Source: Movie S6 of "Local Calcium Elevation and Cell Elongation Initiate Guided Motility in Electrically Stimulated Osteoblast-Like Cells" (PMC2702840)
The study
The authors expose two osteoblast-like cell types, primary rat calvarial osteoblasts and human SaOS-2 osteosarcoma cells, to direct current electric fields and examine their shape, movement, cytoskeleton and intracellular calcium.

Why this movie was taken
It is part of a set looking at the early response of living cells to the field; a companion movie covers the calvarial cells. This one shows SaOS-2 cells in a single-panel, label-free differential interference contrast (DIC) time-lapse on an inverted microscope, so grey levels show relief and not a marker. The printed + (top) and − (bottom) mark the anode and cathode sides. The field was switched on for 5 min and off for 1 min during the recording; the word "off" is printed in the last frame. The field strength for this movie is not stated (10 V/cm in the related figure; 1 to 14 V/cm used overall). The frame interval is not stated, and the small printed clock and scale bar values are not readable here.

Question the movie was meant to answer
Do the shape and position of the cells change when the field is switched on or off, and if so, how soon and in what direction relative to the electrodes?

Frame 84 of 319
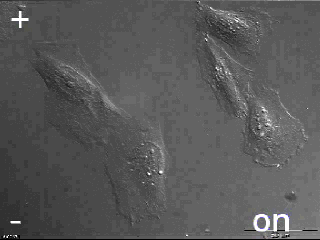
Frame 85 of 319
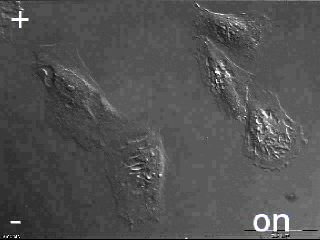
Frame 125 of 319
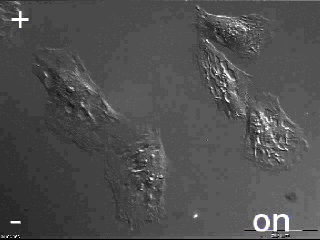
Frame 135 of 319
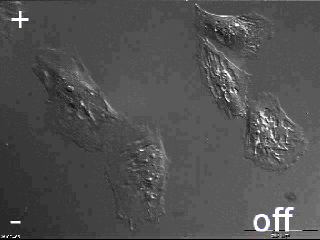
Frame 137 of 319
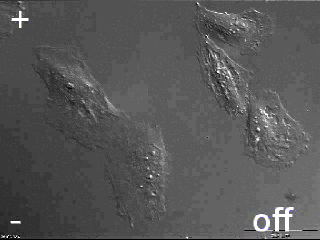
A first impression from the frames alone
Ruffling in one cell moves from the cathode-facing rim to the outer, anode-facing rim over the cycles. Frames: in the first recovery (73-84) the beaded rim and a bright ruffle include the cathode-facing margin. In the second (146-162) the strongest beads sit on the outer margin. From the third recovery (216-239) to the end, a thick continuous ruffle runs along the outer and anode-facing side, while the cathode-facing margin and the flank toward the left-hand pair become spiky and recede. Inference: the cell is acquiring a front and a rear cycle by cycle before its body moves. The notes record each step but not the progression. It fits the anodal migration reported for SaOS-2 cells in longer exposures, but this is one cell, and its outer side is oblique to the field.

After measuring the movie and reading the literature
One cell's rear retracts and front edges forward
In one of five bone-like cells exposed to repeated electric fields, the lower left edge pulled in while the upper right edge advanced, but another cell in the same view pulled in its edge facing the positive electrode, so the movie does not show that the field set the direction.

What cannot be tested comes first. The source set holds no field-free or reversed-field recording at this magnification, and S2, the long SaOS-2 movie, is too coarse to resolve rims. The cause of what follows is therefore untested. The check that was possible, the other four cells in this movie, does not support a shared anodal response.

What is seen is one cell of five changing shape. The picture itself jumps 5-7 px whenever the field changes; three of three specks outside cells move together, and registration on one steadies the others to 1 px. In the registered frames, between the first and fourth recoveries, the lower-left edge of the lowest right-hand cell withdraws 15.5-18 px and its cathode edge 7-12 px, while the flank, right and anode-facing edges advance about 4-10 px. These signs hold in nine of nine combinations of centre and threshold. The outline centroid moves 46 degrees off the field, and the nuclear patch only a few pixels, late. Calling this a front and rear before the nucleus moves is fair. Whether rear or front goes first is not resolved.

The first reader's headline, ruffling that moves from the cathode rim to the outer rim, is weaker. Cathode relief falls (20, 15, 10, then 14) and the anode sector rises, but the flank was already the strongest rim in the first recovery, where DIC shear favours it. The anode/cathode ratio ends higher only at the strictest threshold and is flat or lower in six of nine settings.

The neighbours disagree. The upper left cell withdraws its anode-facing margin by 22 px. The lower left cell loses 5.5 px on the cathode side and gains 7.5 px on the right. The top right and mid-right cells show no change beyond their ranges on the lines drawn. My earlier by-eye claim that two neighbours matched is withdrawn. In S5 about two of five calvarial cells show the mirror pattern by eye only.

The source paper reports the end state: SaOS-2 cells protrude and migrate toward the anode over hours (Figs 2D, 3F, S2). Fig 6 shows this field of view but only the first minute. The rim change over cycles is not described. The nearest paper is the source itself; what remains new is a one-cell description.

I hold the edge asymmetry at about 90% real and field bias at about 40%, level with contact-guided or spontaneous polarisation. The movie's practical lesson is to register it on debris before reading any shift at the switches; I claim this for S6 only.

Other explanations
1. Spontaneous or contact-guided polarisation, moving away from the attached neighbour (about 40%): fits the oblique axis and the disagreement among the five cells; controls in Fig 2B migrate in random directions. No control of rim behaviour to test it.
2. Contraction or stress retraction from a strong field, at whichever margin is weakly attached (about 20%): fits the large withdrawals in this cell and, on the opposite side, in the upper left cell. Against it as the whole story: area within 1% to off3 and outward movement of the right rim; area does fall 6% by off4.
3. Image shift: real (3 of 3 specks), but excluded as the cause of the registered net edge change.
4. DIC shear: upper-right edges are favoured in all windows, so 'the ruffle is on the flank' is partly optical. It does not explain edge displacement.
5. Threshold choice: explains much of the apparent relief trend, not the edge signs (9 of 9 settings).
6. Focus or contrast change with the field: handled by comparing off-windows only.

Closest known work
Nearest: PMC2702840 (source, opened in full). Same: SaOS-2 fronts face the anode after hours. Different: here, edge withdrawal and advance in one cell over about four field cycles. PMC3042415 (opened, keyword passages; same group): leading-edge NHE3/actin and Na,K-ATPase/vinculin in anode-directed SaOS-2; no rim time course in those passages. PMC5863766 (opened, keyword passages): front-first versus rear-first start of migration in Dictyostelium; different cue, and the order is not resolved here. PMC8616144 and PMC7500600 (abstracts only): pulsed fields and electrical persistence. What is left as new: a one-cell description of edge change between field cycles, with no shown cause.

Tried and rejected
Unregistered kymographs showed recoil at each switch; registration largely removed it. My first report said two right-hand neighbours also lose cathode-side margin; that was by eye and is withdrawn: the top right cell measured 1.5 px, within its range, and the middle right cell's cathode margin was not measured. I also gave the relief ratio as a trend; the recheck shows it depends on threshold. Dark spot and top-left corner rejected as substrate references. One script crashed; the first speck track jumped to the rim and was redone. Template matches below about 0.5 were not relied on, and several cells have them. A reverse image shift in S5 is only hinted at and not claimed.

